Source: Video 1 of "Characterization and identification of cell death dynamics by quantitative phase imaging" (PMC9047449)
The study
The authors use label-free quantitative phase imaging on cultured human retinal pigment epithelium cells (hTERT-RPE-1) given 600 to 700 µM hydrogen peroxide. They measure how each cell's shape and mass distribution change over time, using sigmoid fits.

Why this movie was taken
It is a single-cell example of the image series and the features extracted from it. Top right: phase map of one cropped, segmented cell (colour bar 0 to 4.5 rad; phase reflects dry mass per unit area). Below: the same cell in grey; a blue ellipse, if drawn, is a nuclear edge region found by software. Left: cell area, mean of central phase, fried-egg score (central area/cell area), circularity and nuclear edge score; shading and numbers concern the fits. End-point fluorescence insets: Caspase-3/7 (green, caspase activity) and EthD-III (red, DNA dye for dead cells). Frames are 6 min apart, 0.0 to 2.4 h on the printed clock; imaging began about 30 min after staining. Scale bar 9.6 µm.

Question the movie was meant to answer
Do the cell's shape and phase distribution change during imaging, and if so how, when and where?

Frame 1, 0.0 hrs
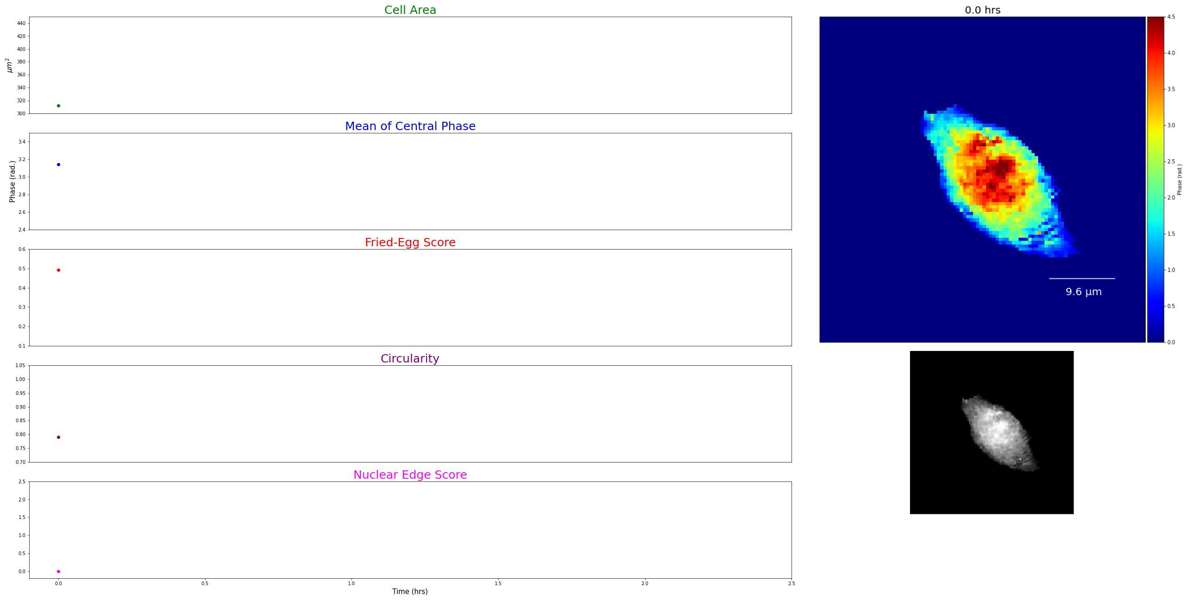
This is a single human retinal pigment epithelium cell exposed to hydrogen peroxide, imaged through the phase delay its own dry mass, mostly protein, imposes on light. A healthy RPE-1 cell holds itself flat with actin, focal adhesions and an intact, ion-pumping membrane. Peroxide enters and oxidises thiols, lipids and DNA, and it strains mitochondria. In other work, such damage leads either to caspase-driven apoptosis, with shrinkage and blebbing, or to lytic death, in which ATP and ion control fail, the membrane leaks, and the cell swells or loses mass. The experiment asks whether shape and mass distribution reveal that course before end-point dyes do.

At this point the cell is still polarised and apparently attached, a spindle with two tapered ends (circularity about 0.79). Its mass is piled in the middle, reaching about 4 rad, and thins toward the edges; the central region fills about half the cell (fried-egg score 0.49). An area near 310 µm² is small for a spread RPE-1 cell, so it has probably already retracted, though one frame cannot show that. The nucleus does not stand out from the cytoplasm (nuclear edge score 0). No caspase or EthD-III readout is shown yet, so its fate remains open.

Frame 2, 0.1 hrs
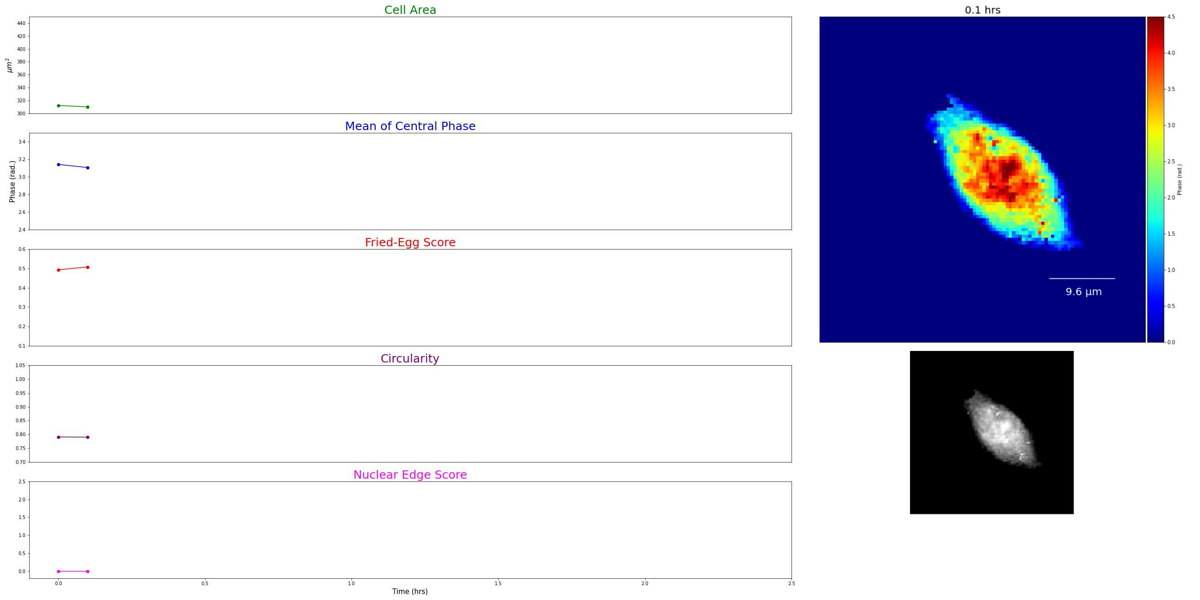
Over these first six minutes the cell holds its shape and its mass. It keeps both tapered ends and the same dense core, area stays near 310 µm², circularity stays at 0.79, and the nuclear edge score remains 0. Central phase slips from about 3.14 to 3.10 rad while the fried-egg score rises from about 0.49 to 0.51. With only two time points, neither change can be told from measurement noise.

The cell is therefore neither blebbing, as in typical apoptosis, nor visibly ballooning or emptying, as expected once the membrane fails. Its surface membrane and remaining attachments are probably still working well enough to hold volume and form. That doesn't mean it is unharmed: oxidative damage to mitochondria, lipids and DNA can build up without moving enough mass to alter phase. This interval serves as a baseline for judging later change.

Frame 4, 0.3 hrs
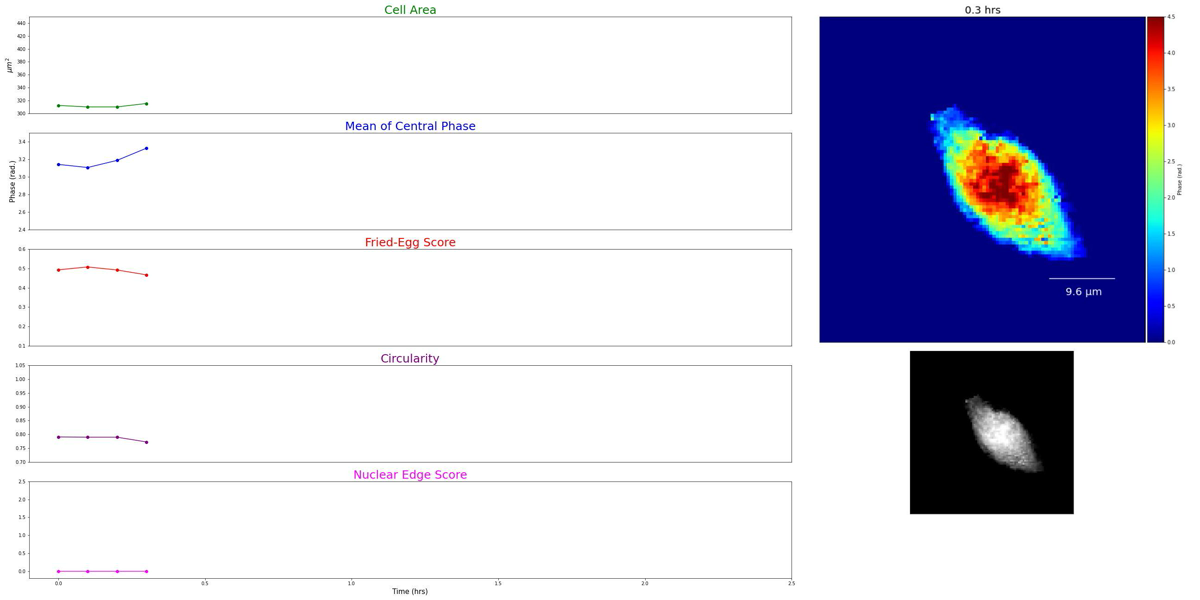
The cell is probably still holding the same shape and mass; the denser-looking centre is not good evidence that it is contracting. Central phase climbs over two steps, from about 3.10 to 3.19 to 3.33 rad, and the densest core widens, while the fried-egg score falls from about 0.51 to 0.47. However, phase summed over the whole cell also rises by about 6% in the last six minutes. A cell cannot synthesise that much dry mass so fast, and moving its contents inward would leave the sum unchanged, so most of the rise is probably measurement fluctuation.

Area barely moves (about 310 to 315 µm²), both ends stay extended, and circularity dips only to about 0.77. The shoulder beside one tapered end looks pinched, but patches of faint phase drop out there, so a real indentation is unproven. In other cells, oxidants can activate Rho signalling and actomyosin contraction, and a small contraction could hide within this noise. The persistent dense core argues against large-scale leakage of dry mass so far. There is no visible blebbing, and the nuclear edge score remains 0, so the fate is still open.

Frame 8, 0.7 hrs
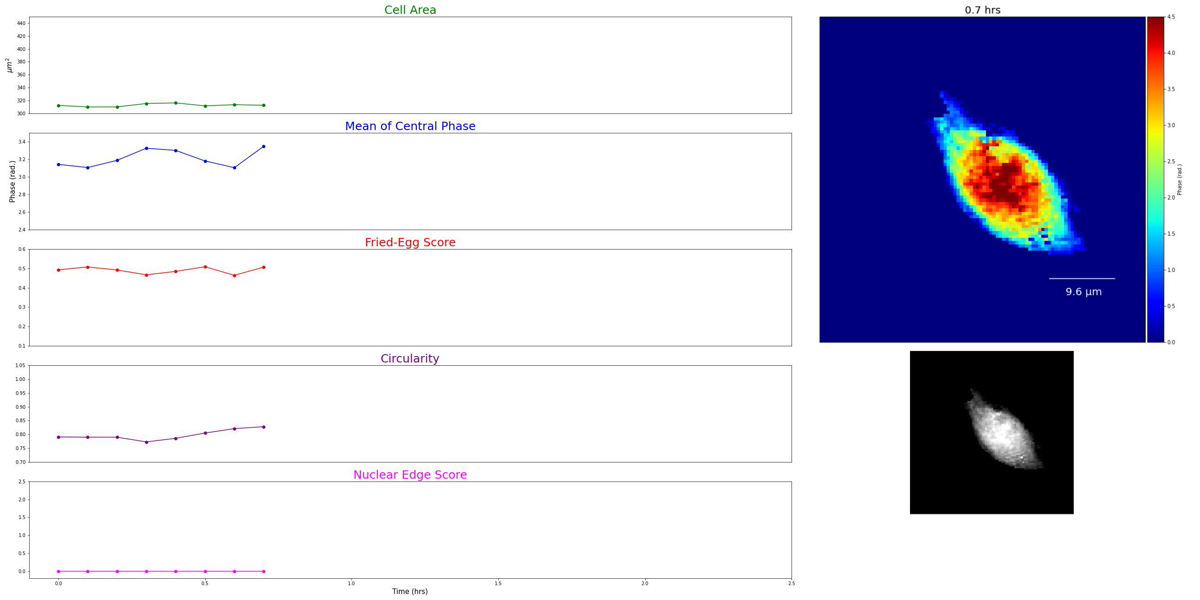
The cell is holding its mass and its spindle form, with no lasting change across this interval. Circularity climbs from about 0.77 to 0.83 while area stays near 313 µm², but the body does not visibly round up: both ends remain extended and the long axis is kept. The small climb probably reflects how the faint shoulder and thin tips are outlined. The fine thread at the tapered end beside that shoulder, also visible at 0.1 and 0.2 hours but not at 0.3, is back. It could be a retraction fibre or thin protrusion near the detection limit, still attached to the substrate.

Central phase falls from about 3.33 to 3.10 rad, then jumps back to 3.35 in the last six minutes, and the fried-egg score wavers between about 0.47 and 0.51. Swings this fast in both directions fit fluctuation better than mass being piled up and released. The dense core persists, with no visible blebbing or emptying, and the nuclear edge score is still 0, so gross membrane failure is not evident. Pixel-sized gaps near the opposite tip are probably phase-reconstruction errors, not holes.

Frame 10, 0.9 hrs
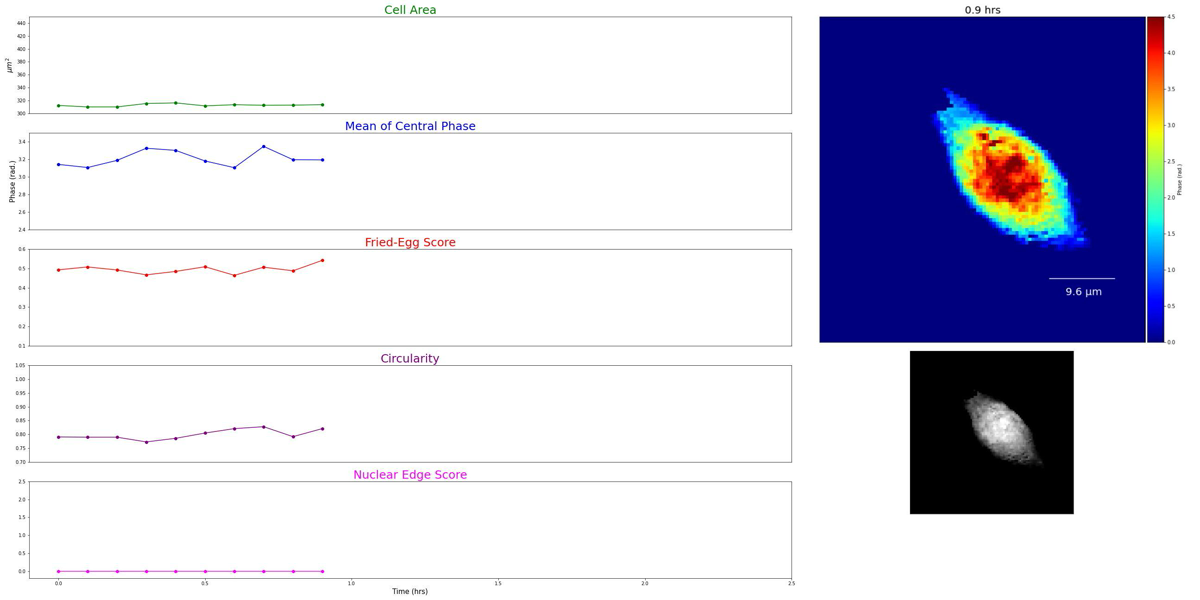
The cell is still holding a steady state: area stays near 313 µm², both tapered ends remain extended and the dense core persists, so adhesion and volume control are probably still working nearly an hour and a half after staining. Central phase drops from about 3.35 to 3.20 rad and then holds, within its earlier range. The fried-egg score reaches about 0.54, the highest so far, but as a single point. Phase summed over the whole cell is unchanged within its usual scatter, so dry mass is being retained. The core looks a little patchier, though that is close to frame-to-frame flicker and does not show organelles moving.

Circularity falls to 0.79 and recovers to 0.82, so the outline is wavering rather than steadily rounding; small changes in the thin tips can move this measure. With no visible blebbing, swelling or nuclear edge (score 0), any oxidative injury has not yet produced a clear structural collapse.

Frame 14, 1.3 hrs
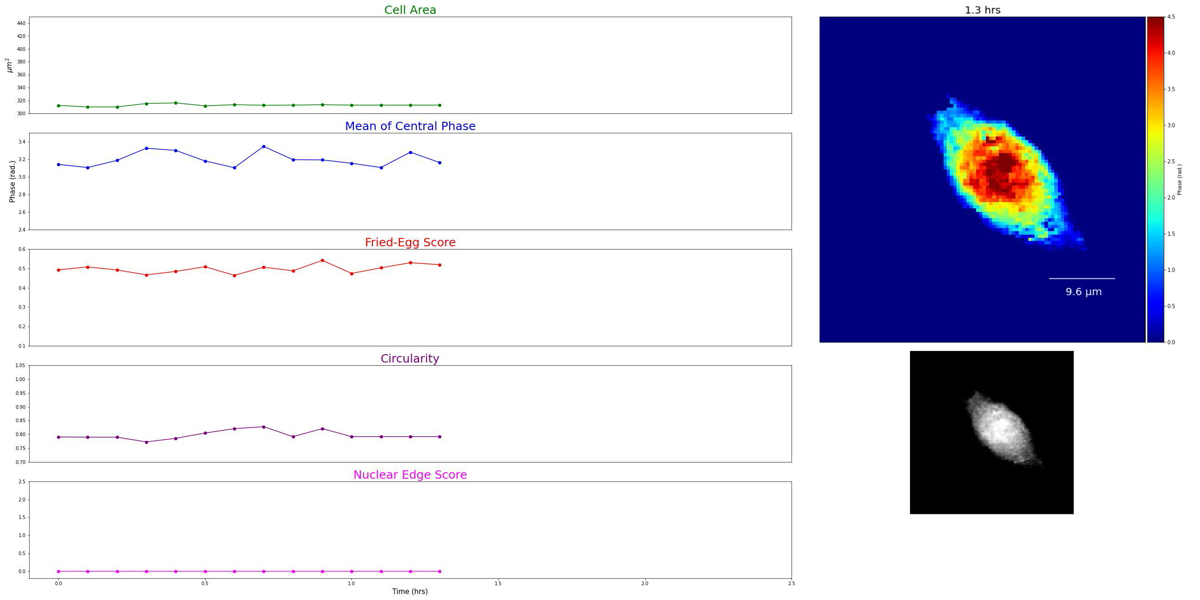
The cell did not measurably change over this interval, so its attachments and volume control are probably still holding about 1.8 hours after staining. Both thin ends remain extended, and phase summed over the cell stays within its baseline scatter, so no net loss of dry mass is detectable. The plotted area (about 313 µm²) and circularity (0.79) are too perfectly constant over four time points to be independent measurements; the software probably carried one outline forward. The steadiness of the phase image itself is the better evidence.

Central phase moves between about 3.10 and 3.28 rad and the fried-egg score between about 0.47 and 0.53, both within their earlier spread. The dense core looks more continuous at 1.2 hours, then slightly patchy again, probably flicker rather than organelles shifting.

Such a record argues against gradual leakage or shrinkage large enough to detect here. It does not show that the cell is healthy: ATP loss or lipid oxidation could be advancing without moving mass. In other work, peroxide at 300 to 500 µM depleted about 90 to 97% of ATP in RPE cells within three hours (PMC3877549).

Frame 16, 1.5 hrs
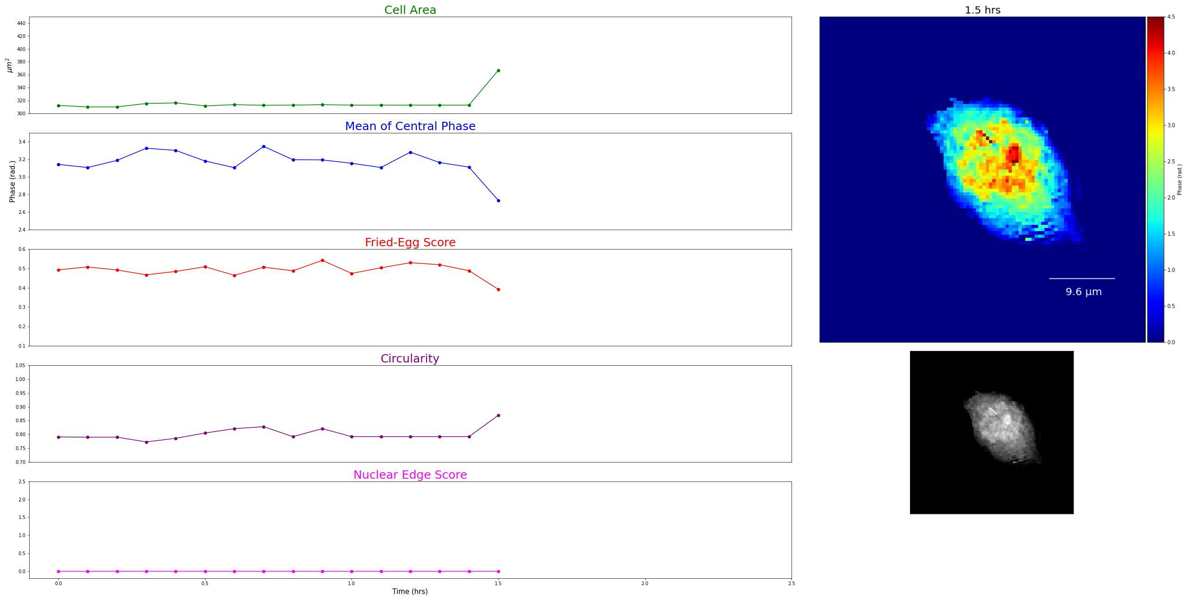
The cell has left its plateau abruptly: within one six-minute step its body bulges sideways between the two tips while its dense core thins out. Until 1.4 hours it was unchanged. Area then jumps from about 313 to 367 µm², circularity from 0.79 to 0.87, central phase falls from about 3.1 to 2.75 rad and the fried-egg score from 0.49 to 0.39, all beyond their earlier spread.

This broad expansion fits swelling: probably ion pumping fails or the membrane becomes leaky, water enters and a weakened cortex yields. Flattening onto the substrate could also widen the footprint. Phase summed over the whole cell is only about 6% below its plateau average, at the edge of the earlier scatter, so the core has thinned mainly because mass spread outward; leakage is unproven.

One compact dense spot, at the peak of the earlier core, survives in the faded centre; what it is cannot be told from phase alone. The nuclear edge score remains 0. Sudden swelling occurs in primary lytic death, but a caspase-driven death can also end in membrane permeabilisation, called secondary necrosis (PMC8720079). Without dye readouts, the type of death remains open.

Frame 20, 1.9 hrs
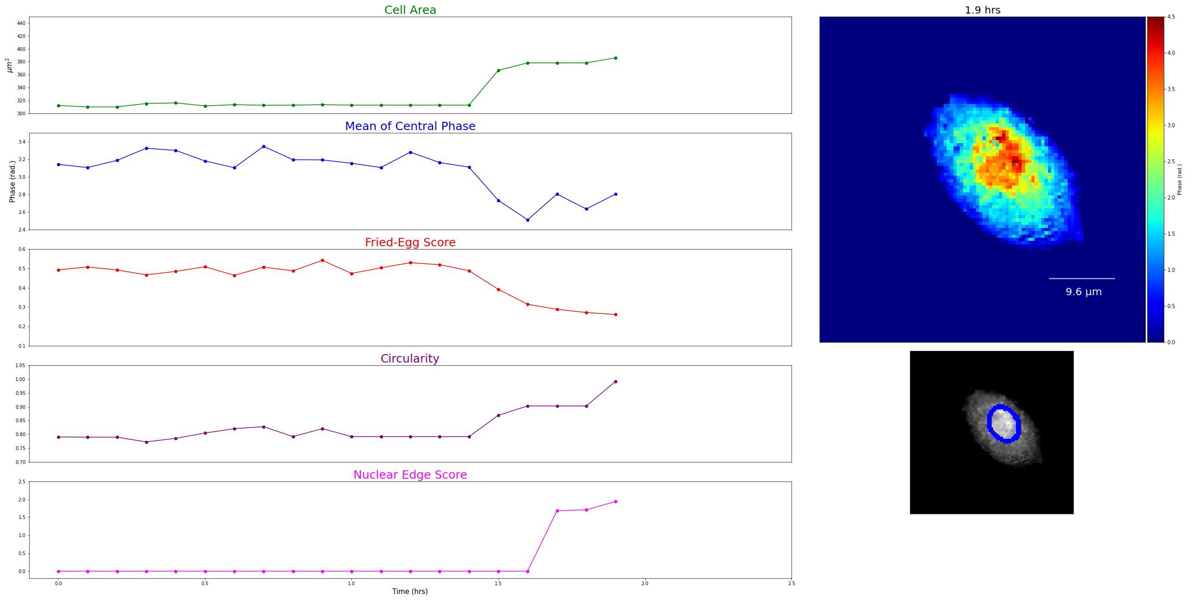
The cell is settling into a "fried egg": a thin cytoplasmic skirt around a compact dense centre, probably the nucleus, which now stands out. At 1.6 hours the core is at its faintest (central phase about 2.5 rad), with no sharp boundary. At 1.7 hours the nuclear edge score jumps from 0 to about 1.7, and it reaches about 1.9. The outlined centre then narrows from about 90 to 70 µm² while its phase per area holds or rises slightly, so the nucleus is probably beginning to condense, although clearing of perinuclear material would also shrink the outline. The fried-egg score falls in shrinking steps, from about 0.39 to 0.31 and then 0.26.

Expansion slows: area rises only from about 367 to 386 µm². Phase summed over the cell drops to about 85 to 90% of its plateau average by 1.6 hours and then wavers without a further fall. The cell has therefore probably lost a modest amount of dry mass through a leaky membrane, but most of it remains and the skirt is not steadily emptying.

The expanded cell still keeps one tapered tip, so circularity near 0.99 overstates rounding. A nucleus becoming distinct while most mass is retained could belong to apoptosis as well as to lytic death, and no dye readout separates them yet.

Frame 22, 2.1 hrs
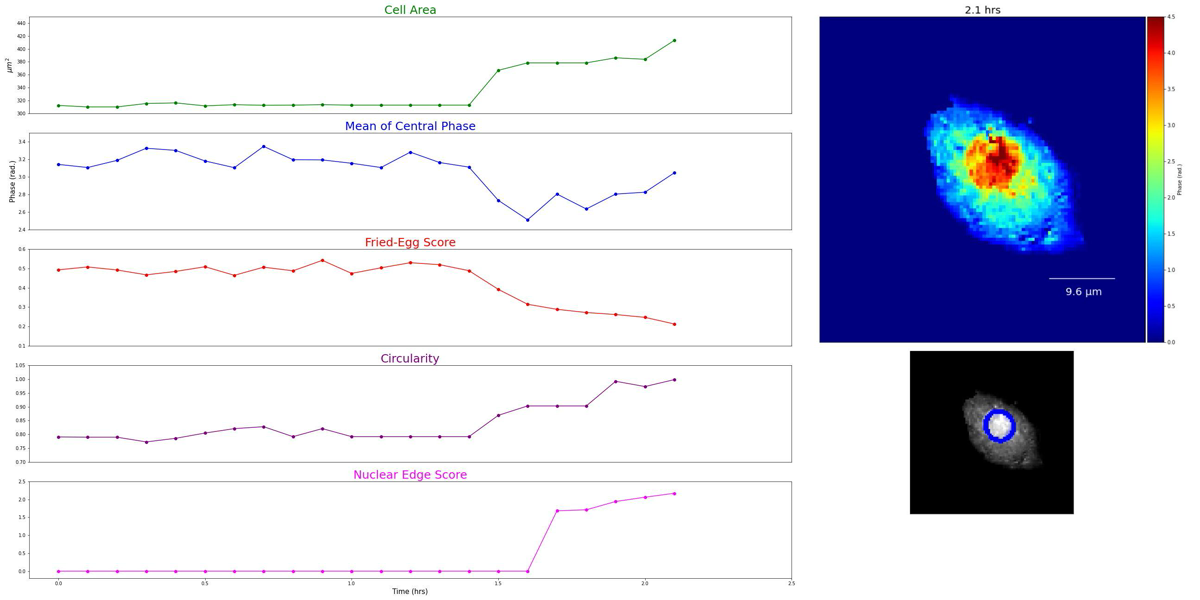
The nucleus is probably condensing and rounding up while the cytoplasm around it stays thin. The outlined centre changes from an elongated oval to a nearly circular body, shrinking from about 70 to 57 µm², and its densest part now exceeds 4 rad. Central phase rises from about 2.8 to 3.04 rad, mostly in the last six minutes, as the fried-egg score falls from 0.26 to 0.21. Phase per area inside the outline rises from about 3.2 to 3.5 rad, while the whole cell's summed phase stays within its recent range. Existing mass is probably being packed or heaped up rather than added. Chromatin compaction (pyknosis) would do this, as would a nucleus growing taller as cytoskeletal tension is lost.

The nuclear edge score climbs to about 2.2, now with a denser nucleus and not just clearing cytoplasm. The plotted area holds near 386 µm² and then steps to about 413, but the footprint in the phase image widens only slightly, so the step probably reflects a refreshed outline on a slowly spreading cell. Nuclear condensation would fit apoptosis, whereas the enlarged body would fit lytic swelling. Absence of visible blebs decides little, because small or brief blebs could pass between images six minutes apart.

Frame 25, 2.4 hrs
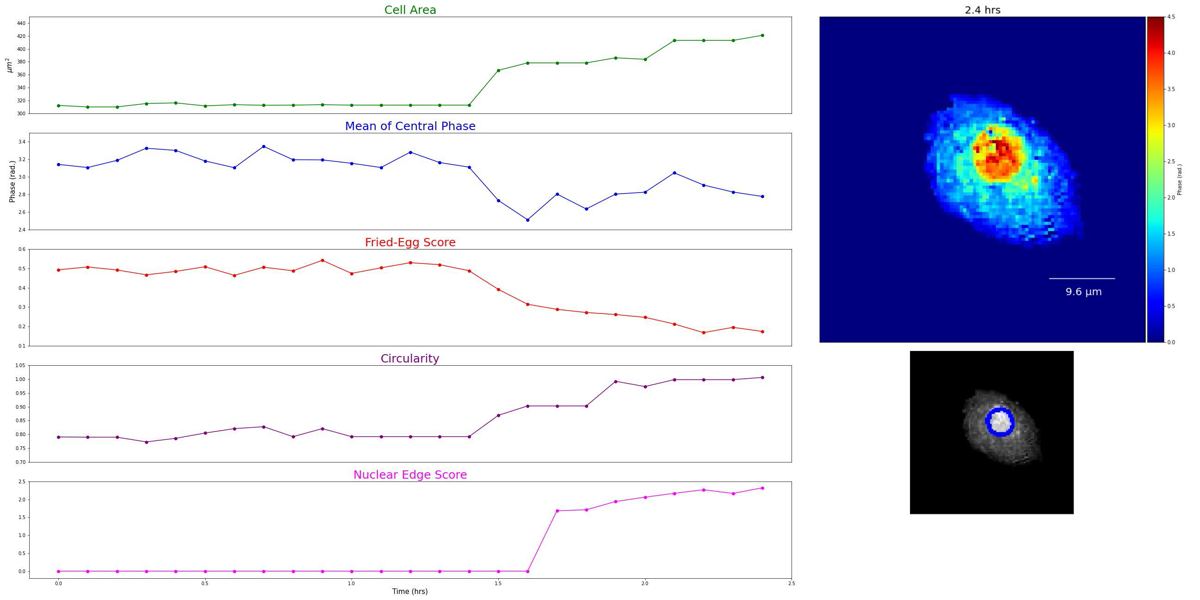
The nucleus continues to shrink and round into a sharply bounded body inside a broad, thin cytoplasmic skirt. Its outline contracts from about 57 to 45 µm² and is almost circular at the end, while phase per area inside it falls only slightly, from about 3.5 to 3.35 rad. That fits nuclear condensation with some material leaving or being unmasked at its edge. The nuclear edge score wavers up to about 2.3.

The software's wider central region loses phase at every step, from 3.04 to about 2.78 rad, while the fried-egg score drops to about 0.17 to 0.20. Phase summed over the whole cell also falls, unevenly, to about 77 to 84% of its starting plateau, and the skirt thins to around 1 rad. Some protein is therefore probably escaping through a permeable membrane, yet most dry mass is still held.

Area is plotted at 413 µm² for three points and then about 421, consistent with slow spreading. The last tapered end has blunted, probably as cortex and adhesions stop holding the spindle shape. The cell thus combines a condensed nucleus with an enlarged, thinned body, so shape and phase alone leave apoptosis ending in membrane failure and primary lytic death both possible. No caspase or EthD-III readout is shown yet.

